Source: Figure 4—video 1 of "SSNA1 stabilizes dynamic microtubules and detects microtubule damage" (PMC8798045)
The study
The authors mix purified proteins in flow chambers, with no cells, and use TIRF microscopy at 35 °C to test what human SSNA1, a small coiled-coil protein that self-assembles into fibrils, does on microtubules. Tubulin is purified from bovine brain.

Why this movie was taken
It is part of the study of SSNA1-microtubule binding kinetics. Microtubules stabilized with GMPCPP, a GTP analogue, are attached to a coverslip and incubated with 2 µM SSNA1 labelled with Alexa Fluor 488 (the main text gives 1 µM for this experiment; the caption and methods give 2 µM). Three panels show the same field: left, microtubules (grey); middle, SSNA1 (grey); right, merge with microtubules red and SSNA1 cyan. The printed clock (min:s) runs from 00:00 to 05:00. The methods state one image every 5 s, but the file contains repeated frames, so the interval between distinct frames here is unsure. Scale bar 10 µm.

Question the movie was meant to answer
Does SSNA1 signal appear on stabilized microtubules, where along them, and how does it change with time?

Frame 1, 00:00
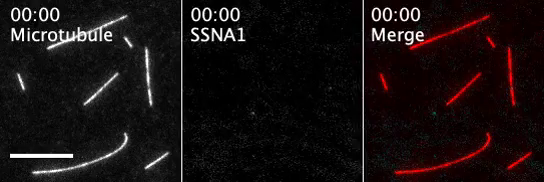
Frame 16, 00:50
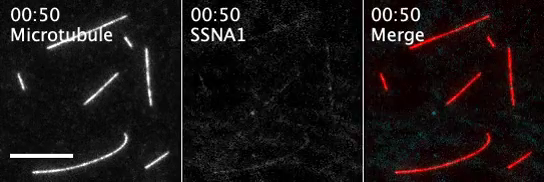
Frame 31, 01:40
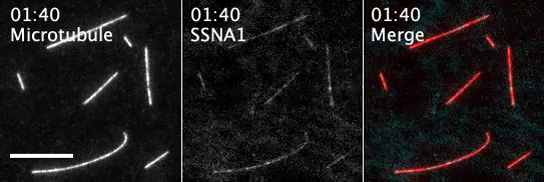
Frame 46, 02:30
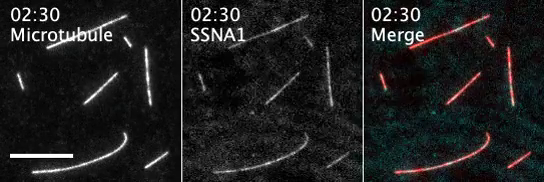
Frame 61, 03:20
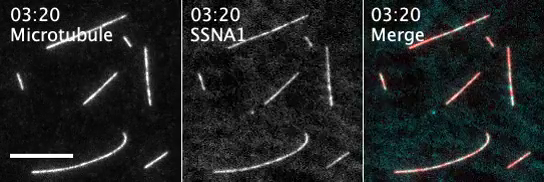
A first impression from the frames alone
SSNA1 occupies a tubulin-dim site first, and the rest of the lattice then catches up with it. Seen: one SSNA1 spot lies on the upright microtubule from 00:00, before any filament is traced. It is conspicuous at 00:10-00:20 and 01:00, stays in the same place and does not visibly widen. Its contrast with the neighbouring lattice falls as the coat fills in, so by 03:20-05:00 it is only modestly brighter in the SSNA1 panel. Inference: this is what a preferred site of small capacity would do, filling early and then stopping while ordinary lattice loads later. It does not look like a nucleus that spreads. The dim tubulin could mark missing dimers, a mismatched junction where two microtubules annealed end to end, or simply poorly labelled tubulin. The companion spastin movie, where SSNA1 collects in tubulin gaps, favours damage. This is a single site, so a chance SSNA1 cluster is possible.

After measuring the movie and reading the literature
One early SSNA1 spot on a dim microtubule stretch
At one of ten dim tubulin stretches examined, the fibril-forming protein SSNA1 sits as a dot from the first image and keeps a roughly fixed lead while an even coat builds up around it; that SSNA1 prefers dim stretches is already in the paper, and this dot could equally be a stuck clump.

SSNA1 assembles into fibrils on microtubules, and the source paper names it a sensor of damaged lattice. The first reader saw SSNA1 occupy one dim tubulin site early, with the surrounding coat catching up.

The test that matters most went against a general reading. Of ten tubulin dips on the five longer microtubules, one has a clear early SSNA1 spot; one is weakly positive, four are negative, and the nine others average no excess. The positive one is the deepest, with tubulin at 0.47 of its flanks, but dips at 0.64 and 0.65 show nothing comparable. Everything below concerns that one site.

The spot is real and present from 00:00, next to a stable stretch where tubulin is half as bright. The 31 distinct images are 10 s apart. Between 70 and 190 s site and flanks rise in parallel (0.61 and 0.66 units/s), so the excess is flat (-0.06+-0.10/s); it is still rising before 60 s and lower after 200 s. The fading contrast is a roughly constant lead on a growing coat. The site's total does not stop: it triples. Clipping of the darkest pixels exaggerates the early contrast, and widening depends on the method.

The cause is untested. A small lattice defect that fills early fits. So does a clump of SSNA1 stuck there: an equally bright early spot lies off the microtubules and persists, and a clump would give a fixed lead. Lattice covers only about 5% of the field, which argues against a blind hit, but this is a post hoc argument from one spot. Dim tubulin may be missing subunits, a junction or sparse label; only 5-10% of tubulin carries dye.

The spastin movie supports early filling at three of three gaps measured on one microtubule, but contradicts a small capacity: excess there grows about three- to fourfold. Videos 2, 3 and 6 do not test it, and there is no second untreated wash-in movie.

The paper already reports SSNA1 enrichment at dim regions of untreated GMPCPP and Taxol microtubules as natural damage, and plots spastin gaps over time. This field is in Figure 4-figure supplement 1, with the patch in its 0 min merge; only total intensity was measured. CSPP1 behaves similarly in accumulating at discrete sites. What is left is one time course of one natural dip: a minor lead, needing raw data from many untreated fields.

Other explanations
(1) Pre-formed SSNA1 cluster or fibril fragment stuck on or near the dip. For: an off-microtubule spot is as bright at 0-20 s (578 against 525 units) and persists; the spot is near point-like; a fixed offset is what a stuck cluster gives; 9 of 10 dips lack a comparable spot. Against: traced lattice covers only ~5% of the area and this is the deepest dip, so a blind hit is unlikely, though that is a post hoc estimate from one spot. About 40%. (2) Annealing junction or protofilament mismatch: not distinguishable from missing tubulin here; included in the best explanation. (3) Uneven tubulin labelling with no structural defect (label at 5-10%), SSNA1 there for another reason: about 10%. (4) Display artefact: clipping exaggerates contrast but cannot make a fixed spot, and the differently scaled 0 min merge shows it: below 5%. (5) Spreading nucleus: not supported; rows 91-94 beside the spot stay low (-1, then 15) while distant lattice loads, although the Gaussian fit widens.

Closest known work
Nearest: PMC8798045 (source, opened): same protein, same preference for dim lattice, natural and spastin-induced, with time courses only for spastin gaps, which keep growing. Left as new: one time course at one natural dip with a roughly fixed lead. PMC9948759 (CSPP1, opened): gradually accumulates at discrete sites on GMPCPP and Taxol microtubules and at laser damage; different protein at 5 nM; no later lattice catch-up in the passages read; cites SSNA1 as a defect binder. PMC5576077 (opened): reporter tubulin fills gaps in stabilized microtubules, GMPCPP included; no SSNA1. PMC12350680 (C. elegans SSNA-1 structure, opened): fibrils; no lattice-damage kinetics in the passages found. PMC7280784 (CLASP and lattice damage, abstract only).

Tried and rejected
Dips in general fill first: rejected for this field (1 of 10 clear, 1 weak, 4 negative; nine others average -0.3). Correlation of early SSNA1 with tubulin: -0.53 upright, -0.35 curved (shift p 0.06), -0.25, -0.12 and +0.09 on the others; dimmest 10% of lattice 14.2 against 8.1, but 11.1 against 8.4 without the upright microtubule, so weak. Middle-period correlations are stronger on two microtubules (diagonal -0.71, top -0.27), but the diagonal one is gone late (+0.09). Drift: ~1 px sideways in the tubulin channel, followed per frame. Repeated frames removed. Bleed-through rejected: the spot is at a tubulin dip. Spreading nucleus not supported. Video 4 as support for a fixed lead: rejected; excess grows 37 to 156, 66 to 200, 39 to 171 at three gaps before display limits.

